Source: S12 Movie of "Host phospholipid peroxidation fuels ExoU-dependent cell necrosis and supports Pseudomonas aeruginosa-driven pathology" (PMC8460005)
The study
The authors ask how ExoU, a phospholipase that Pseudomonas aeruginosa injects into host cells, acts on those cells, and whether host lipid peroxidation plays a part. They use cultured cells, mice and human bronchial organoids.

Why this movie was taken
It is one of a set of six (uninfected, exoU-expressing or exoU-deficient bacteria, each with or without ferrostatin-1). Here a human bronchial organoid, derived from normal lung tissue next to a tumour and embedded in matrix, was microinjected with exoU-deficient P. aeruginosa (strain PP34 background) in the presence of 40 µM ferrostatin-1, a lipid peroxidation inhibitor, given 1 h before infection and kept throughout. Propidium iodide in the medium (presumably the red-orange overlay) marks cells with permeabilized plasma membranes. The injected suspension also contained phenol red. Single panel, transmitted light, 10x objective, one image every 15 min; the printed clock runs from 0 to 690, which fits minutes. Scale bar 275 µm.

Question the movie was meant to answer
Under this condition, do the organoid's shape, size and propidium iodide signal change over about 12 h, and if so when and where?

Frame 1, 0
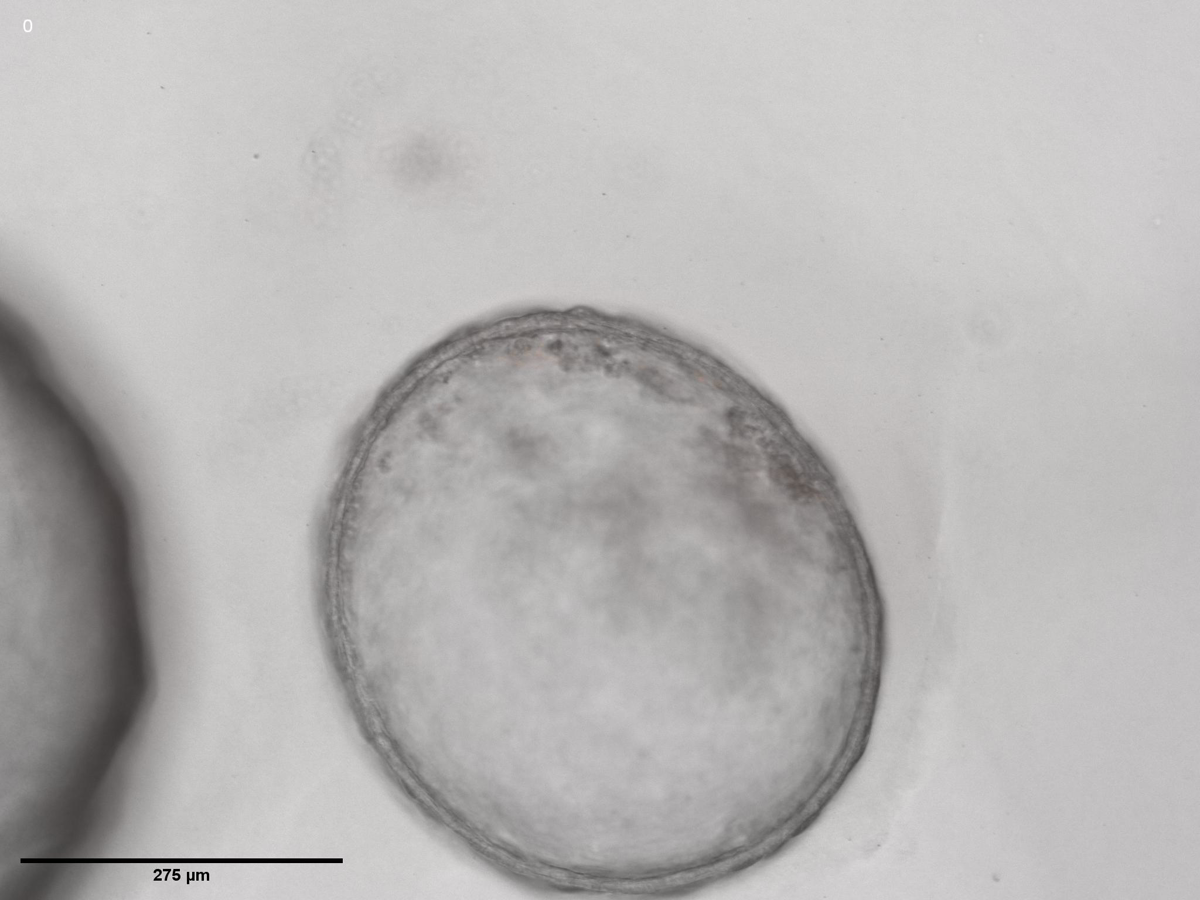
The bronchial epithelium has closed into a hollow cyst about 0.5 mm across, with a continuous wall roughly 20 µm thick around a fluid-filled lumen. In cystic airway organoids the apical face, with cilia where these have formed, points inward (PMC8647008). Tight junctions and ion-driven water transport normally keep such a lumen inflated, and the taut, smoothly rounded outline here fits a pressurised cyst.

Microinjection puts the bacteria on the luminal side, the face an inhaled pathogen would meet. Without ExoU, *P. aeruginosa* lacks the phospholipase that attacks host membranes from within, but other virulence factors may remain. Ferrostatin-1 should also limit lipid peroxidation in the host cells. The test is therefore whether the barrier holds when both are removed, or whether other bacterial activities still permeabilise cells and collapse the cyst.

At the start, the epithelium looks intact, with no visible breach. Propidium iodide marks only faint specks in or beside clumped material, along two neighbouring stretches of the inner wall in the same half of the cyst. These are probably cells shed and dead before or during injection, since organoids commonly accumulate such debris. The cloudy lumen may hold mucus, debris and bacteria, which cannot be told apart at 10x. A second, out-of-focus organoid lies alongside.

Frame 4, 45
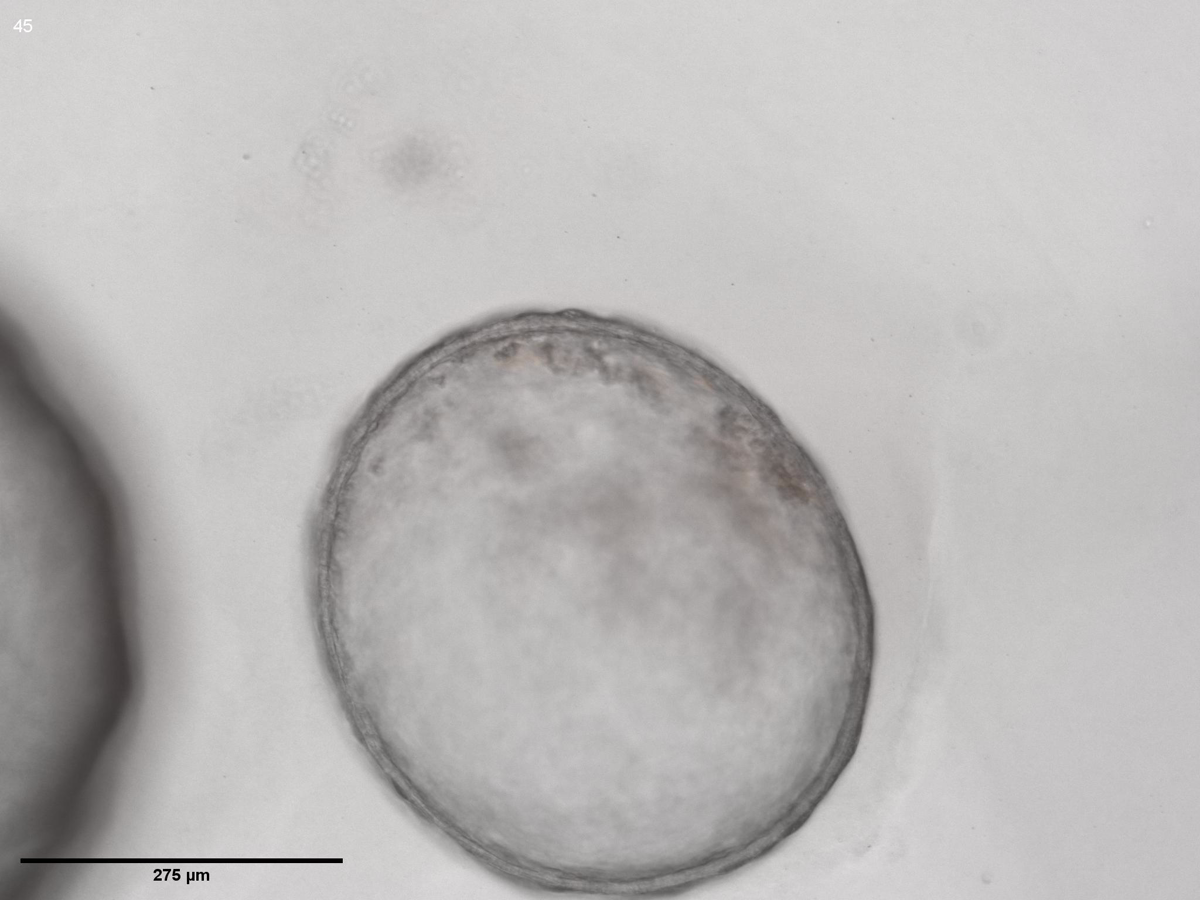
The epithelium still holds its fluid 45 min in: the cyst keeps its diameter to within a few tenths of a percent and its taut outline, with no fold or gap in the wall. Any net loss of luminal fluid must therefore be small.

Propidium iodide has roughly doubled, still from a low level, in the clumped material at both labelled stretches of the inner wall. A faint tint has also begun to appear in the blurred material deeper in the cyst. The rest of the visible wall remains essentially unlabelled, so permeabilisation is not spreading along it.

The simplest reading is that cells already dead or shed are binding more dye as it slowly reaches their nucleic acids, perhaps through the injection track or a slight leak between cells. A few newly permeabilised cells, injured by injection or by ExoU-independent bacterial factors, could look the same at this resolution.

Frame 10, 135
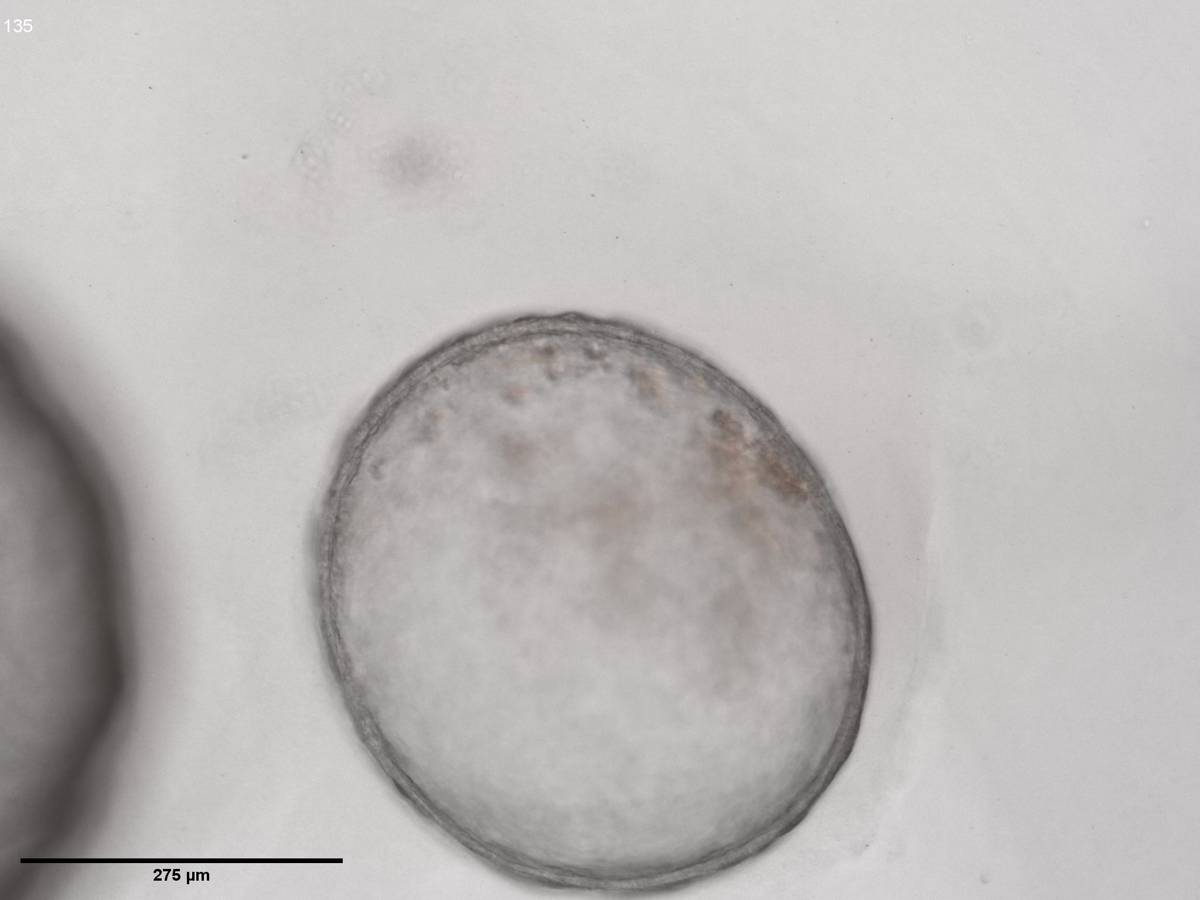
The epithelium stays closed and inflated at 135 min, but it has started to lose a little volume while dye-accessible nucleic acid builds up inside. The wall remains continuous and almost unlabelled. The cyst has narrowed by about 1% (5 µm) since 45 min, in small steps that mostly run the same way from one image to the next; this suggests slight net fluid loss, not deflation.

Propidium iodide rises steadily, without a sudden step, and about doubles over these 90 min. It strengthens in the largest clump, in several smaller clumps along the same half of the inner wall, and in the blurred material deeper in the cyst. That material could be luminal contents or epithelium above or below the focal plane, so some wall cells may be affected unseen. The debris beside the wall has also separated into more distinct clumps, perhaps as mucus and shed cells rearrange.

Slow dye entry into old debris still fits, but newly labelled clumps make continuing permeabilisation of shed or loosely attached cells more plausible than before. ExoU-independent bacterial factors could contribute, as could ordinary death after shedding; this movie alone cannot separate them.

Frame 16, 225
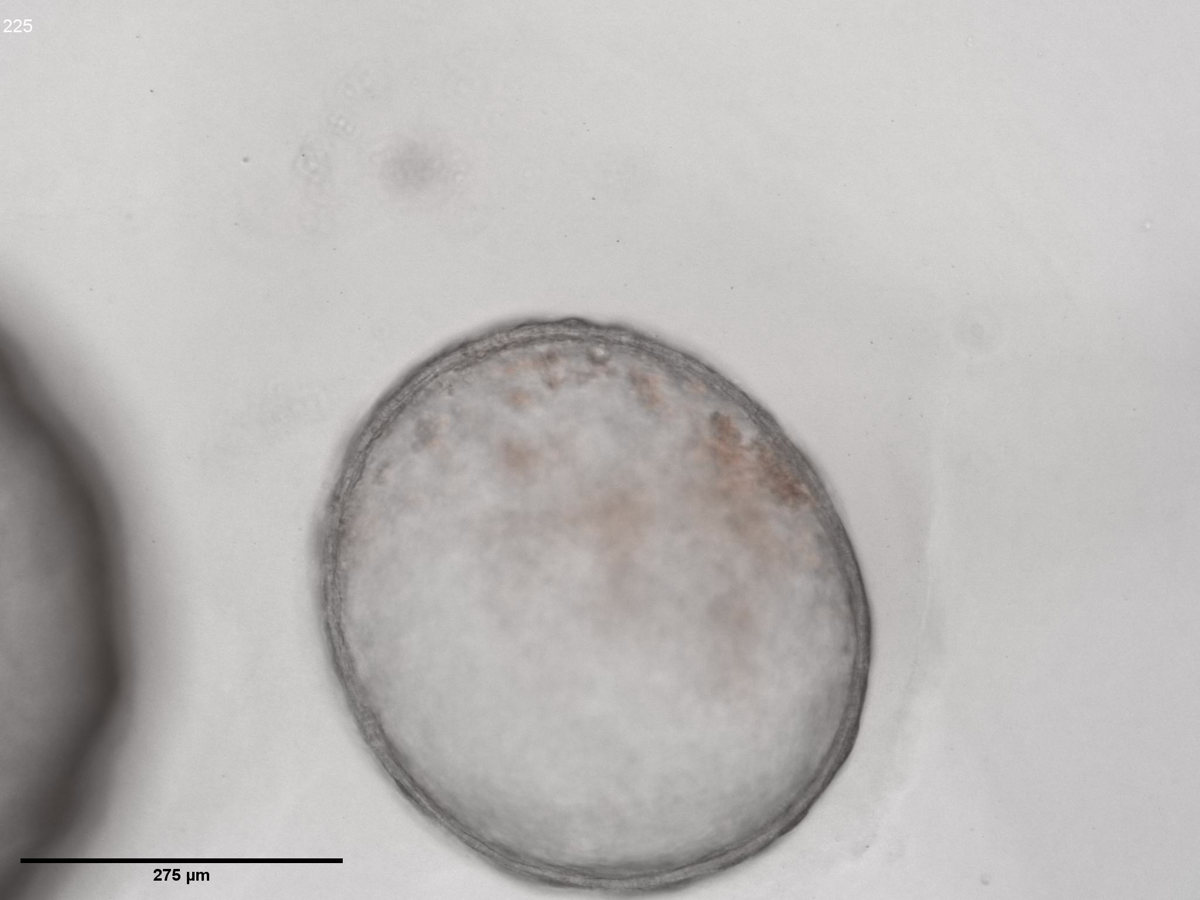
The epithelium remains closed and smoothly rounded at 225 min, while the cyst goes on narrowing slowly, by about another 1% in 90 min. The wall stays sharp, continuous and taut throughout, so the focal plane has probably not simply slid away from the widest section. Fluid leaving by absorption or leak therefore slightly exceeds fluid secreted, but by too little to slacken the wall.

Propidium iodide keeps rising in the places already marked. The large clump by the wall gains about a third, and the blurred material deeper in the cyst gains about half. Such a gradual rise fits dye reaching more DNA in dead cells and mucus-bound debris, plus perhaps a trickle of newly permeabilised cells; it does not look like a wave of lysis. A faint tint beside the wall facing the neighbouring organoid could be luminal material or a few wall cells, and is too weak to call epithelial death.

Bacterial growth in the lumen is likely but cannot be seen here. Whatever the bacteria are doing, they have not yet visibly broken the barrier.

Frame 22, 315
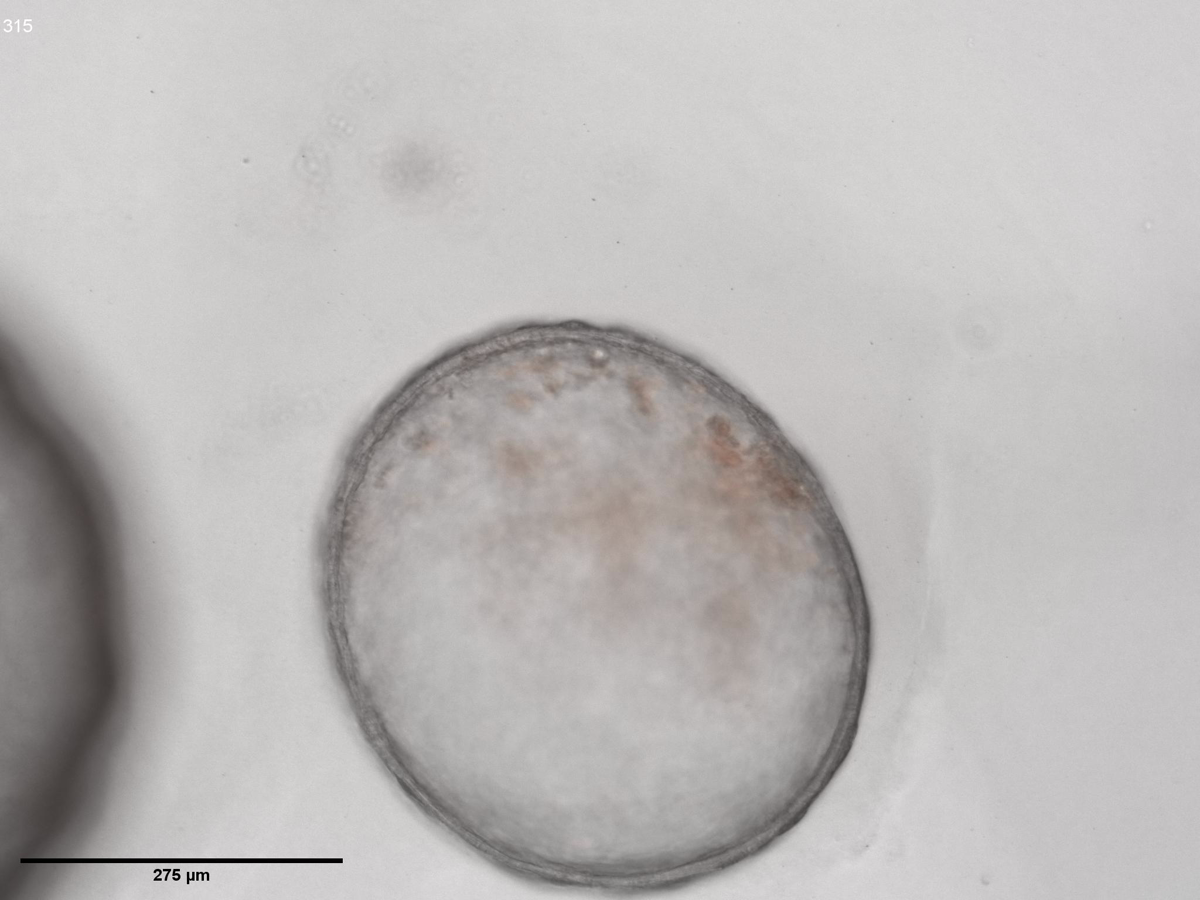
The epithelium stays closed through 315 min, with a continuous, smoothly curved and almost unlabelled wall. The cyst narrows by a little under 1% again at the same slow pace, and is now about 3% narrower than at the start. Secretion is nearly, but not fully, replacing the fluid that is absorbed or leaks away.

Propidium iodide still rises, by about a fifth, in material that was already marked: the large clump by the wall, several small ones along the same half and the deeper patches. The faint tint beside the wall facing the neighbour also strengthens slightly. No clear new region lights up, so membrane failure is not visibly passing from cell to cell.

The labelled patches, including the blurred ones deeper in the cyst, hold nearly the same positions over these 90 min. They are probably trapped in thick mucus or attached to the epithelium rather than floating freely. This keeps open the possibility that some blurred patches are dying wall cells above or below the focal plane. Even so, any such loss is too limited to collapse the cyst.

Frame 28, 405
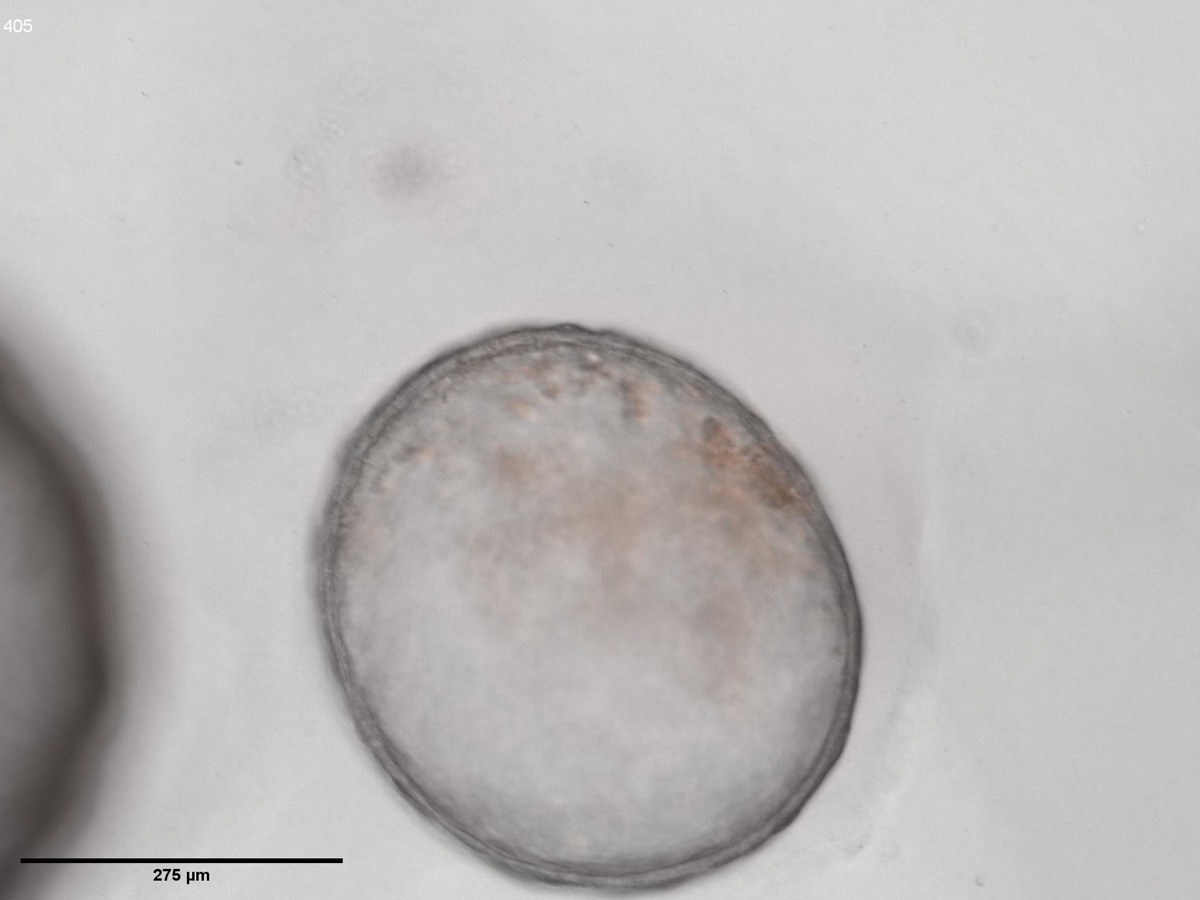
The epithelium is still closed and inflated at 405 min, with a continuous, taut and almost unlabelled wall. The cyst has narrowed by about another 0.5%, bringing the total to 3–4%; a sideways displacement shared with the neighbouring organoid is drift.

Propidium iodide is rising more slowly than before: the labelled half gains a little under 10% over these 90 min, and no new stretch of wall clearly takes up dye. This fits a limited pool of dead cells that is approaching full staining, with few new ones added. Near the wall facing the neighbour, one small clump changes from a compact body to a thin labelled streak between about 360 and 405 and sits about 10 µm from its earlier place. At least some debris can therefore rearrange, although most holds its position.

In other studies, *P. aeruginosa* interacts poorly with intact, well-polarised airway epithelium from its apical side (PMC10062669). That may help here, but this movie alone cannot separate it from ExoU loss or ferrostatin-1.

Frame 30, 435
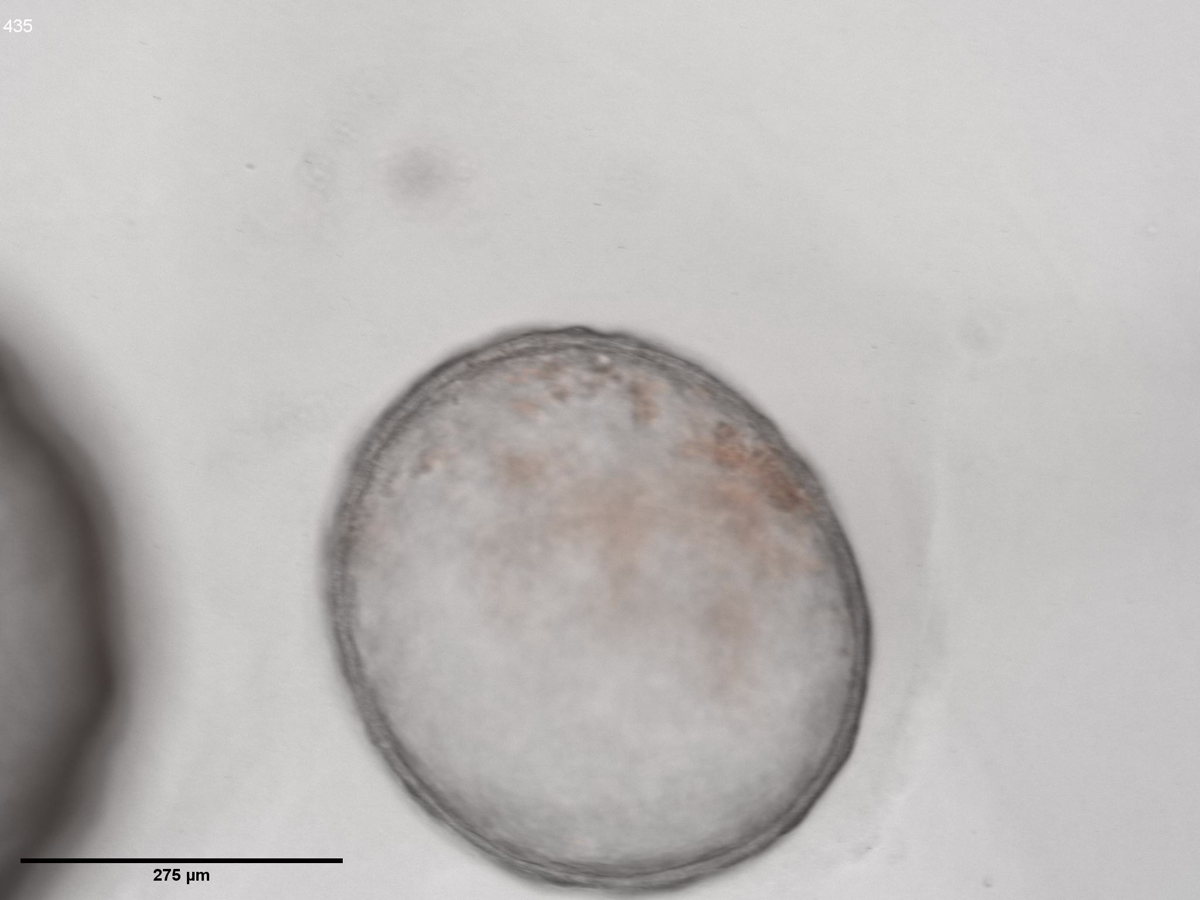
The epithelium changes very little over these 30 min: it stays closed and inflated, with a continuous, taut wall and a diameter that is the same within measurement error. The whole cyst shifts by about 7–8 µm, but the surrounding matrix and the neighbouring organoid move with it, so this is stage drift and not a change in the tissue.

Propidium iodide gains only a few percent. The large clump by the wall, the smaller clumps and the blurred deeper patches keep their relative positions and nearly the same strength. The faint label beside the wall facing the neighbour looks slightly more distinct, but by no more than a small focus change could produce over so short an interval.

More than seven hours after imaging began, there is still no sign of permeabilisation spreading from the labelled material along the visible wall. If bacteria are multiplying in the lumen, any harm they do to the epithelium remains too limited or too slow to collapse it.

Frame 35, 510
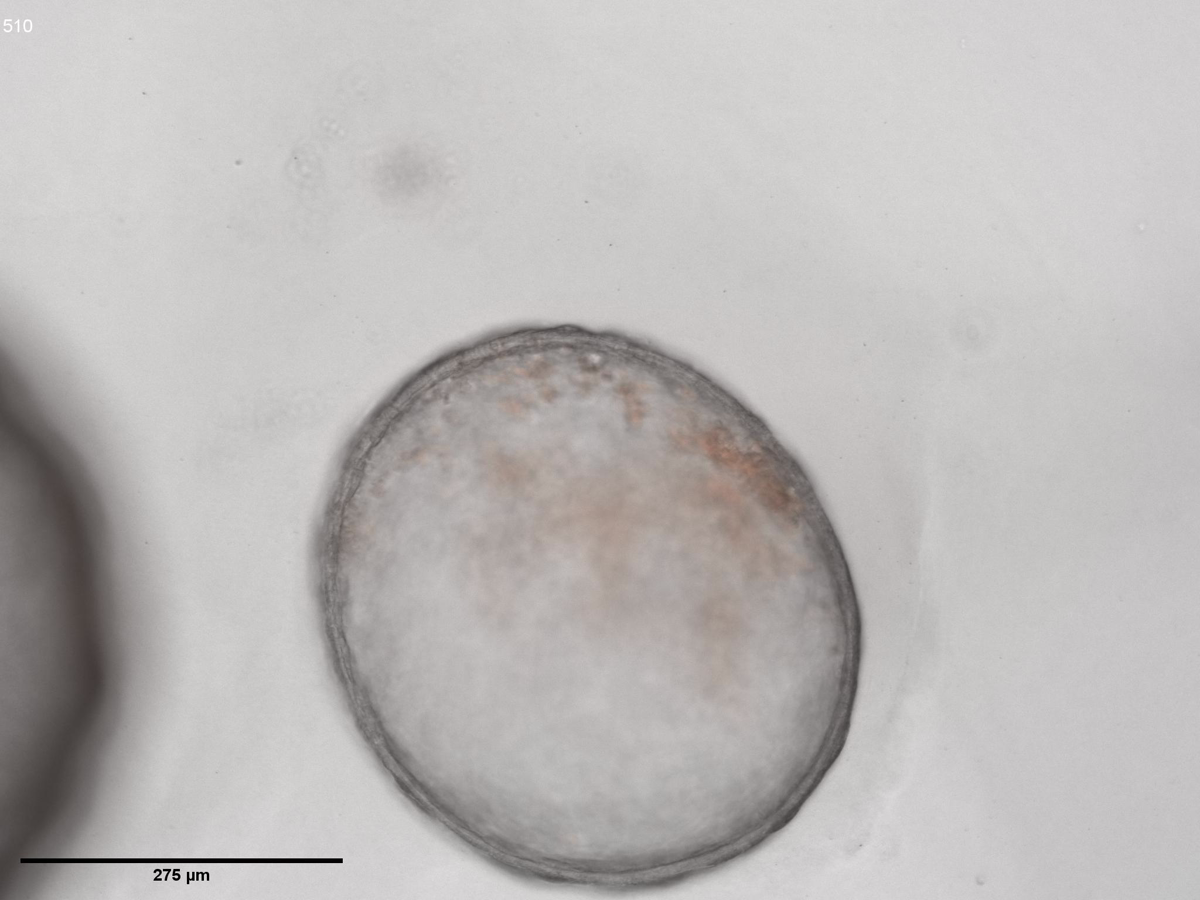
The epithelium stays closed and taut over these 75 min, and its diameter falls by only about 0.3%. The back-and-forth shift of several micrometres is shared with the neighbouring organoid, so it is drift.

Propidium iodide creeps up rather than standing still. The labelled half and the large clump gain about 5%, the deeper patches somewhat more, and the faint label beside the wall facing the neighbour also strengthens a little. That label may be luminal material or a few affected wall cells, seen edge-on or just out of focus. The large clump now looks like a smoother, more even band but keeps its position relative to the wall, so a small focus change or compaction in mucus explains the new look better than a burst of cell death.

So slow a rise 8 h into imaging suggests that few cells in view are newly losing membrane integrity. Live bacteria normally exclude this dye, so bacterial growth in the lumen could continue without raising it.

